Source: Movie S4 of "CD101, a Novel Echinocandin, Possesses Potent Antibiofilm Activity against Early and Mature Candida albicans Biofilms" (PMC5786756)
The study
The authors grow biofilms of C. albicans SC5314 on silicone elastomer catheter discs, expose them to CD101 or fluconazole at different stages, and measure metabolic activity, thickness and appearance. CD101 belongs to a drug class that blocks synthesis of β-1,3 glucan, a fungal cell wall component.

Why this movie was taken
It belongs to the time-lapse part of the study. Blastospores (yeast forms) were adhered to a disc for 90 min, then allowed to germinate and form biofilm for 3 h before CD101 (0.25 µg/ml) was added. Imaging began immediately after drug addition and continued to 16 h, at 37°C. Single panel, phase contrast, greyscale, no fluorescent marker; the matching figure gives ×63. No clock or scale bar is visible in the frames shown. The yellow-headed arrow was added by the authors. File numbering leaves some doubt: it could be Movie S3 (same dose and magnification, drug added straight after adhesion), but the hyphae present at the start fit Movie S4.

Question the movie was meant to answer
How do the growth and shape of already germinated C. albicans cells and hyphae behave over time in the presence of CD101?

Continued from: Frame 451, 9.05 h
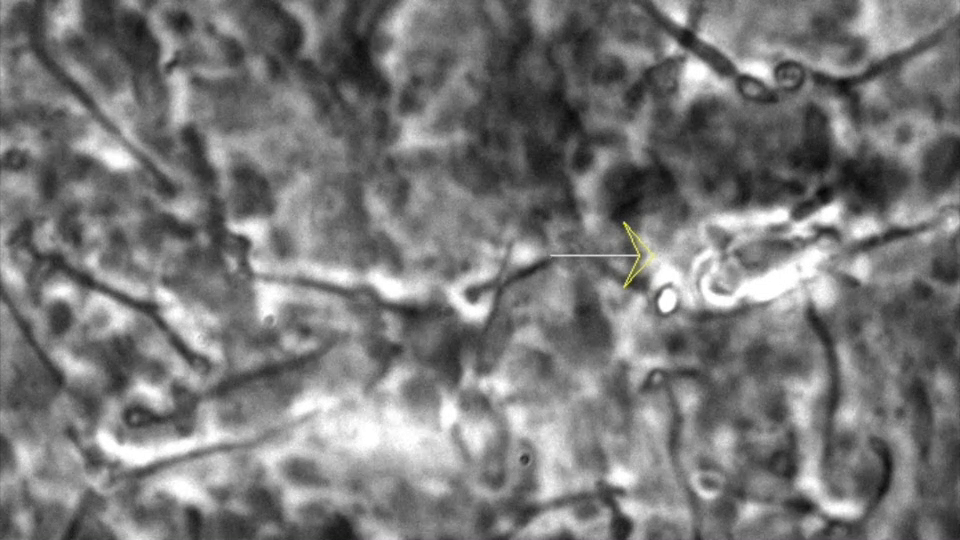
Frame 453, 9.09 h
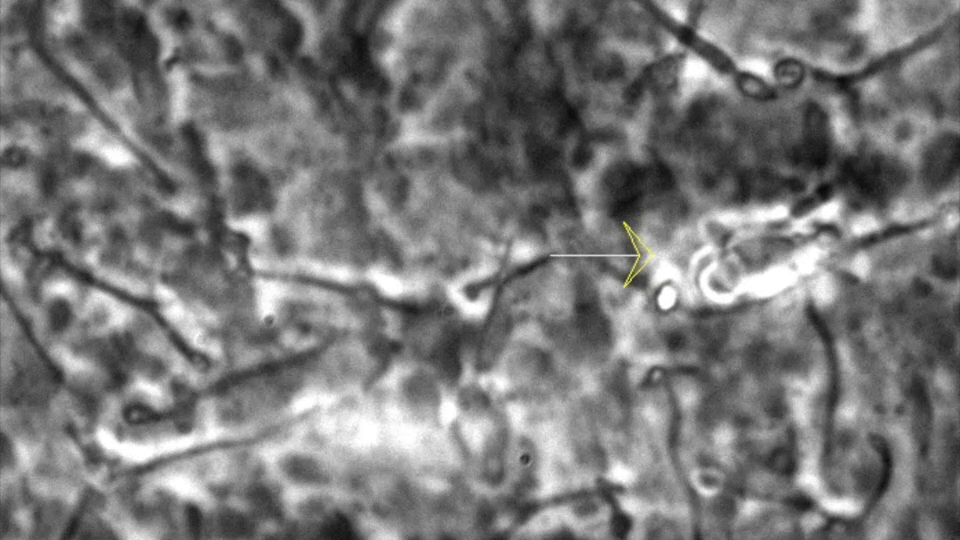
The hyphal network did not visibly change over this ten-minute step. At the remodelling site right of the arrow, the broadened grey compartment, the wedge beside it and the bright rim keep their form, with only slight contrast differences that a small focus or position shift could explain. The compartment neither darkens back to its earlier narrow state nor ruptures, so its widening by 9.05 h was not a momentary flicker. Any yielding of CD101-weakened wall or leakage there is too slow to resolve in ten minutes, although slow rolling of overlapping cells remains possible.

Elsewhere, the left hypha still ends at the same small round tip, the round cell of the top pair keeps its outline and granular contents, and the bright cell below the arrow has no bud. This fits continued growth arrest; an untreated tip could have advanced about two hyphal widths (PMC7643834), but one step adds only a little to the case.

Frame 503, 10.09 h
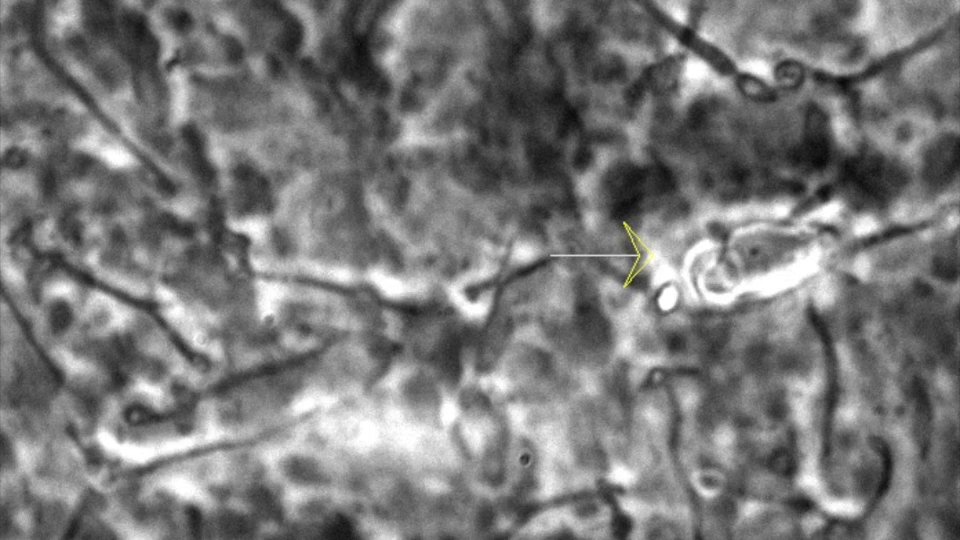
The grey compartment right of the arrow is probably inflating slowly, while the hyphae elsewhere stay arrested. Over the hour it widens steadily from a narrow lens into a smooth-edged oval, encroaching on the bright band beneath it, and a small dark granule becomes distinct inside from about 9.59 h. Steady widening with no reversal since about 8.64 h fits turgor stretching a wall that cannot replace β-1,3 glucan better than it fits rolling of overlapping cells, though rolling is not excluded. The continuous outline argues against rupture so far.

The pale, even interior suggests diluted cytoplasm or an enlarged vacuole. The granule could be condensed cell contents or a vacuolar inclusion, but phase contrast cannot identify it.

The compartment broadens sideways without sending out a bud or tube, so this is not polarised growth. The left hypha's tip, the granular round cell of the top pair and the bright cell below the arrow do not change, so the swelling remains local.

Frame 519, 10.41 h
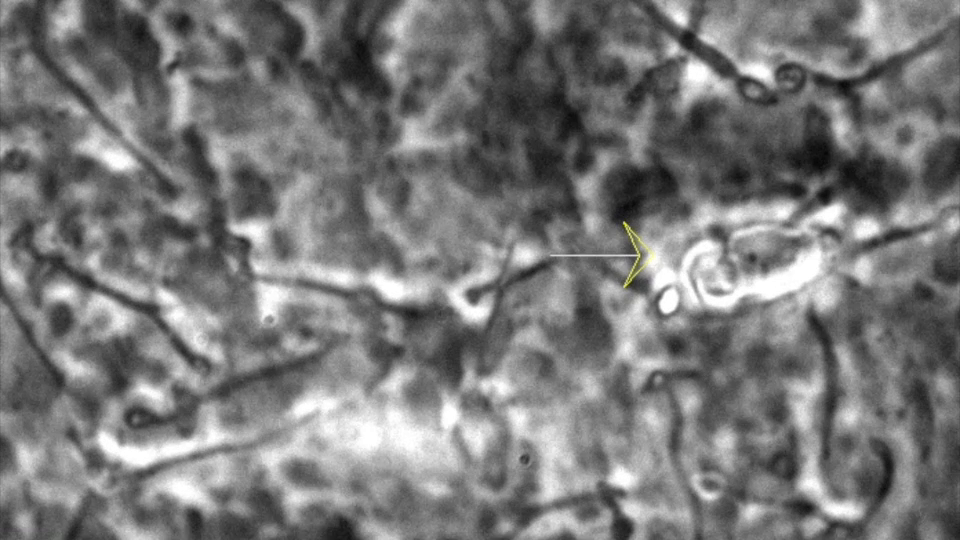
The swollen compartment right of the arrow probably keeps rearranging internally, while the hyphae stay arrested and no cell bursts. Over these roughly 20 minutes its outer outline widens little, if at all. Its even grey interior becomes more mottled, with a darker patch near its lower margin besides the small granule, which stays close to its earlier place. Vacuoles breaking up or cytoplasm condensing inside a damaged cell could produce this texture, although a slight focus shift might too. The smooth, continuous edge still gives no sign of rupture, so the wall, weakened by lack of new β-1,3 glucan, is either yielding very slowly or holding for now.

Next to it, the rounded profile inside the curved bright rim becomes less distinct, perhaps as the swollen neighbour presses on it or as overlapping cells shift. The left hypha's tip, the granular round cell of the top pair and the unbudded bright cell below the arrow do not visibly change, so remodelling remains local.

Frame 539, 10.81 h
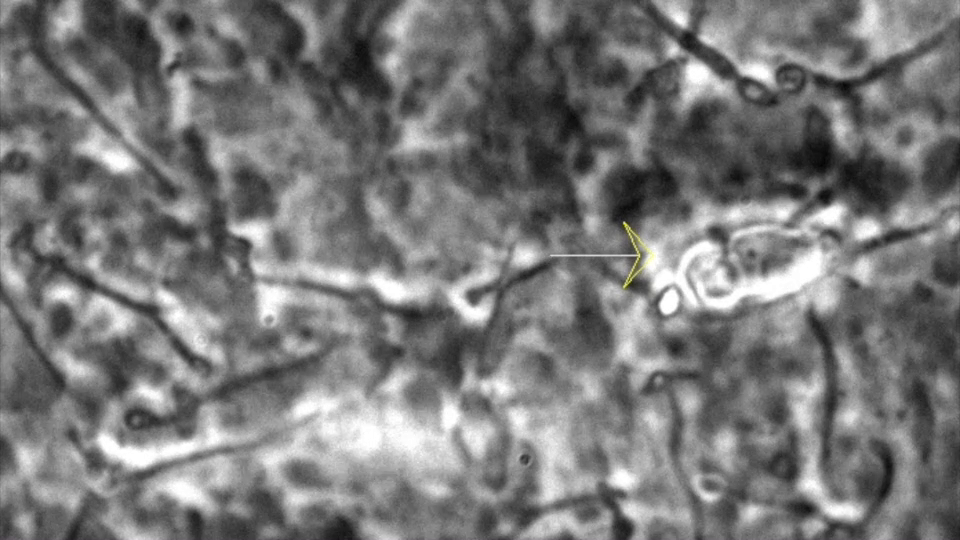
The swollen compartment right of the arrow has probably stopped inflating, at least for now, while its neighbour inside the curved bright rim keeps rearranging. Over these 24 minutes the compartment's smooth outline hardly widens, the small granule stays in place, and the mottled interior persists, so that texture was not a momentary flicker. Turgor may have fallen as the membrane leaked, or older glucan and chitin may be carrying the load; stillness alone cannot separate these.

In the rounded neighbour, the interior gradually turns from fairly even grey to patchy, with brighter areas and thin internal boundaries, while its outer rim stays continuous. Vacuole rearrangement or cytoplasm condensing within a damaged cell would fit, though overlapping cells or a slight focus shift could contribute.

Neither cell visibly bursts or buds. The left hypha's tip and the granular round cell of the top pair do not change, consistent with continued CD101 growth arrest.

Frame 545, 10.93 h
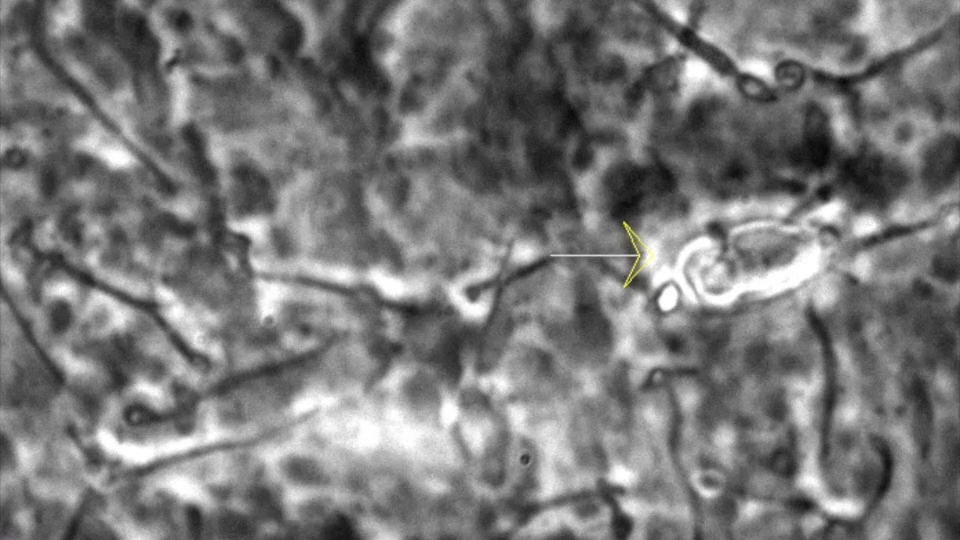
The swollen compartment right of the arrow has probably lost some turgor or begun to leak, while the rest of the network stays arrested. In one step, by 10.91 h, its grey interior becomes narrower and darker, its upper margin lies further inside the bright outer edge, and the small granule that had stayed in place for over an hour is no longer visible. Contents shrinking away from a glucan-poor wall after the membrane leaks would fit, and the outer edge remains continuous, so the wall itself has not visibly burst. The granule may have dispersed or moved.

A general focus shift is unlikely, because the rest of the field changes no more than in a quiet step, but a small local tilt of this compartment could hide the granule. A lasting narrower interior would favour real shrinkage.

The patchy neighbour inside the curved rim keeps its outline, and no tip extends or bud emerges.

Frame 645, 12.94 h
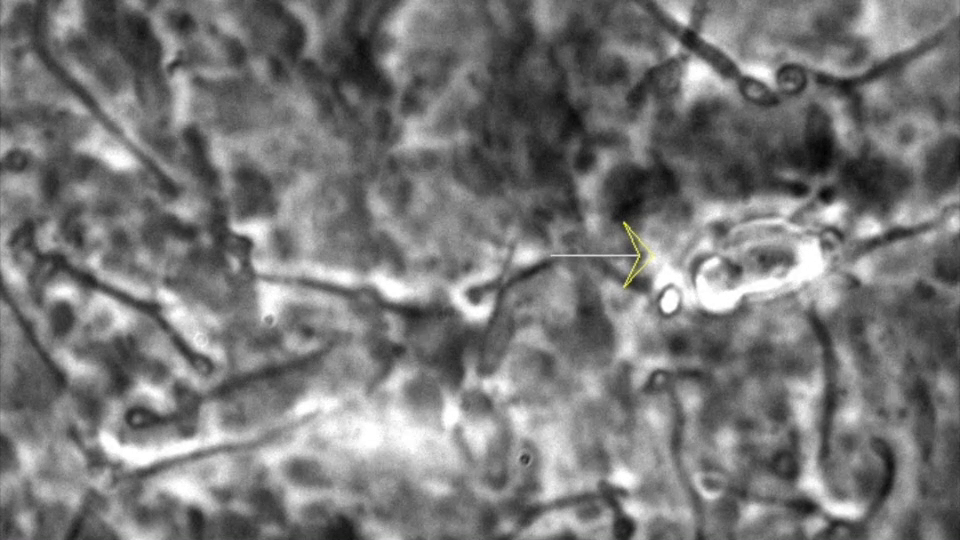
The cell cluster right of the arrow has probably suffered lysis or a major loss of turgor, while the hyphae stay arrested. In one ten-minute step, by about 11.1 h, the rounded, arrow-facing cell abruptly loses its wide curved rim and becomes a smaller, dark-edged body with faint outlines around it. The bright cell below the arrow, which the rim had almost touched, shifts slightly in the same step, as it might if pressure on it were released. Rupture or leakage through CD101-weakened wall would fit, although no breach or escaping cytoplasm is resolved and a sudden roll could look similar. Focus wavers across the field only afterwards, so it does not explain the loss.

The swollen compartment then changes slowly. Its upper outline persists, but from about 11.9 h a second pale boundary separates beneath it, and by 12.94 h the dark, granular contents occupy a narrower band. This lasting retraction fits the shrinkage suggested at 10.93 h, as if a leaking protoplast were condensing inside a surviving wall. A dark granule is visible again, so the earlier one may not have dispersed.

The top pair and the left hypha's tip hardly change, so damage remains local, with no regrowth.

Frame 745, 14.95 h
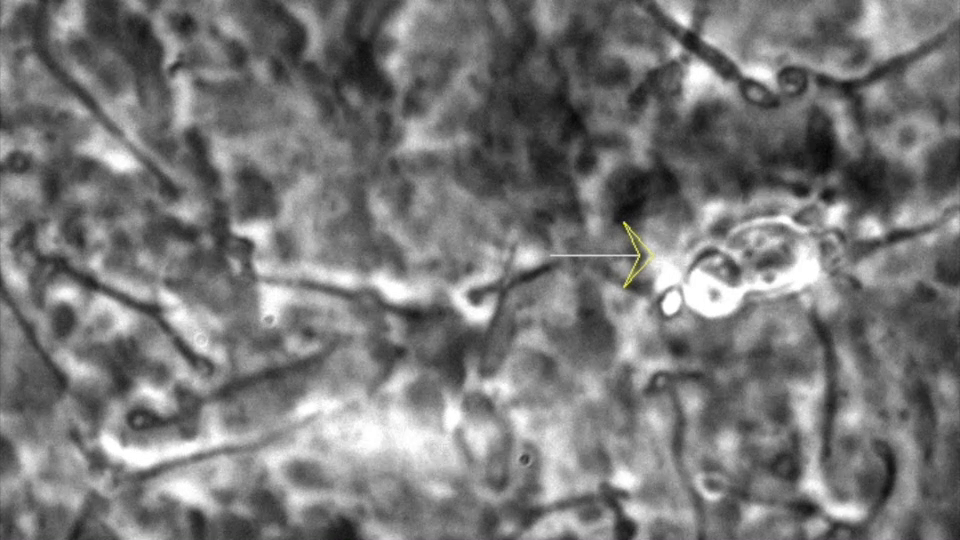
The two cells right of the arrow probably retain, or have regained, some ability to swell, while the hyphae stay arrested. In the compartment that had seemed to shrink, the pale inner boundary fades by about 13.6 h. Granular contents then spread back toward the upper outline, and by 14.95 h several small rounded bodies fill it. Swelling vacuoles or fragmenting membranes inside an old wall would fit. This reversal weakens my 12.94 h reading of a lasting, leaking retraction, since a collapsed protoplast would be unlikely to refill.

The arrow-facing cell also broadens, slowly at first and more clearly after about 14.3 h, with a bright lower lobe that acquires a dark spot. Its glucan-poor wall may be yielding to turgor, which makes complete lysis near 11 h less certain. Slow rolling of overlapping cells could mimic both changes.

No tube emerges from this site. The left hypha's tip and the top pair hardly change, so CD101 still appears to block polarised growth.

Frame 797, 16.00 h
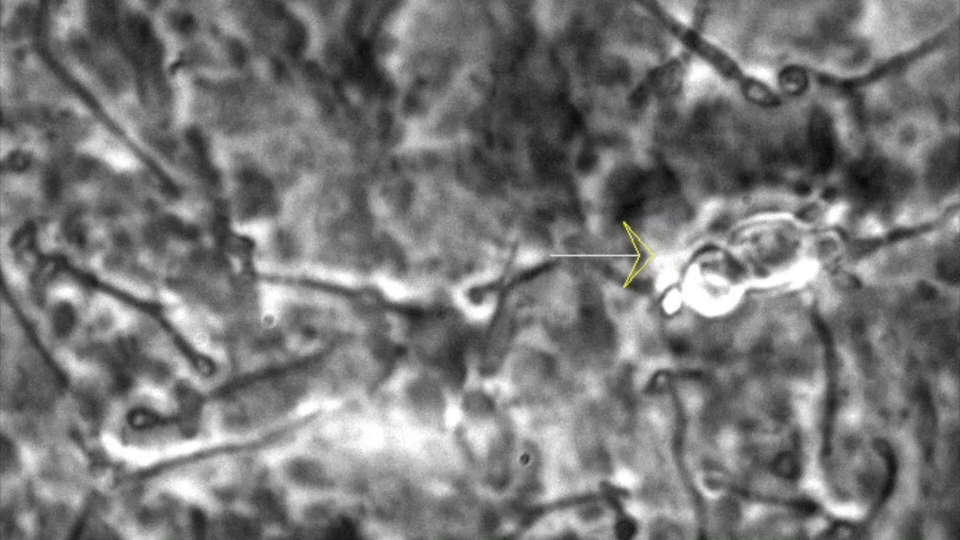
The swollen cells right of the arrow keep rearranging internally but no longer widen visibly, while the hyphae end the movie still arrested. In the larger compartment, small dark-centred bodies remain near the upper margin, above a dark band that lasts until 15.82 h. In the arrow-facing cell, the dark spot in the bright lobe broadens into a grey patch. Vacuole remodelling or fragmenting membranes would fit, and such movement could be passive, so it does not prove life. Steady outlines suggest that older glucan and chitin balance whatever turgor remains.

By 16.00 h the dark band gives way to paler granular contents, but several distant tubes change contrast too, so a focus shift probably contributes.

The left hypha's tip and top pair stay put, with no regrowth. Across the movie, CD101-exposed tips and buds round up within the first hour, many swollen cells collapse between about 1.1 and 3.2 h, and the tubes persist without extending. Untreated cells in the companion movie instead keep lengthening and form a mesh, which supports a drug effect, although that movie starts from blastospores and has a different magnification.

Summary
*Candida albicans* hyphae grow by adding wall at their tips, where Fks synthase makes β-1,3 glucan while turgor pushes the wall outward. CD101 blocks that synthesis but leaves existing glucan and chitin in place. At 0 h, germinated mother cells carry slender tubes made before drug was added. Contrast reverses at 0.20 h and again from 1.05 h through refocusing, so the filaments that faded in the first hour had probably not lysed. Matching views at 0.20 and 1.05 h show tips and buds rounding into beads and rings with little or no elongation.

Swollen cells then fail one by one. Between 1.05 and 2.21 h several mother cells, a bottom bud and a swollen spur at the top each disappear or empty within one ten-minute step. A bud that had inflated since the start collapses at 3.06–3.22 h. The round cell of the top pair widens about 1.6-fold from 1.05 h, then turns granular at 4.4–4.7 h. Right of the arrow, an elongated cell expands for hours, with abrupt local changes near 7.4 and 11.1 h and partial re-expansion by 14.95 h. Tubes persist and no mat forms.

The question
The movie answers this well for growth and shape. In the presence of CD101, most germinated cells stop elongating, and their newest parts swell (0.96 and 1.05 h). Many swollen buds and mother cells then collapse abruptly (2.65 and 3.82 h), while older tubes keep their shape to 16.00 h. The hypha descending from right of the arrow reaches farther until about 1.5 h, through residual growth or settling into focus. Swelling of the cells right of the arrow is clearest at 6.23, 10.09 and 16.00 h. Lysis is probable, but no breach or released cytoplasm is resolved, and some lost cells lay outside the focal plane. Untreated cells in the companion movie lengthen and form a mesh, which supports a drug effect despite a different starting stage and magnification. Without a viability marker, death of the remaining cells is not shown.

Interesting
1. Tips and buds swell before cells collapse, while tubes made before treatment hold. The newest wall may yield because it lacks glucan, whereas older glucan and chitin carry the load. Confidence is high for the pattern and moderate for the cause. Chitin staining, tagged Fks1 and untreated hyphae at the same stage and magnification could test it.

2. Collapses cluster between about 1.1 and 3.2 h and strike single cells while attached tubes persist. Septa may isolate failed compartments. In other work, *C. albicans* hyphae under caspofungin at its inhibitory concentration kept growing and began to lyse only from 4 h (PMC12884456), so drug, dose or growth stage may set the timing. Confidence is moderate. Propidium iodide, cytoplasmic GFP and a septum marker would show whether leakage stops at septa.

3. The swollen compartment right of the arrow appears to shrink by 12.94 h, then refills with rounded bodies by 14.95 h. Vacuole remodelling in a cell that can still regulate its volume could explain this, as could passive membrane fragmentation or rolling. Confidence is low. A vacuole dye, a membrane-potential dye and drug washout could separate these.

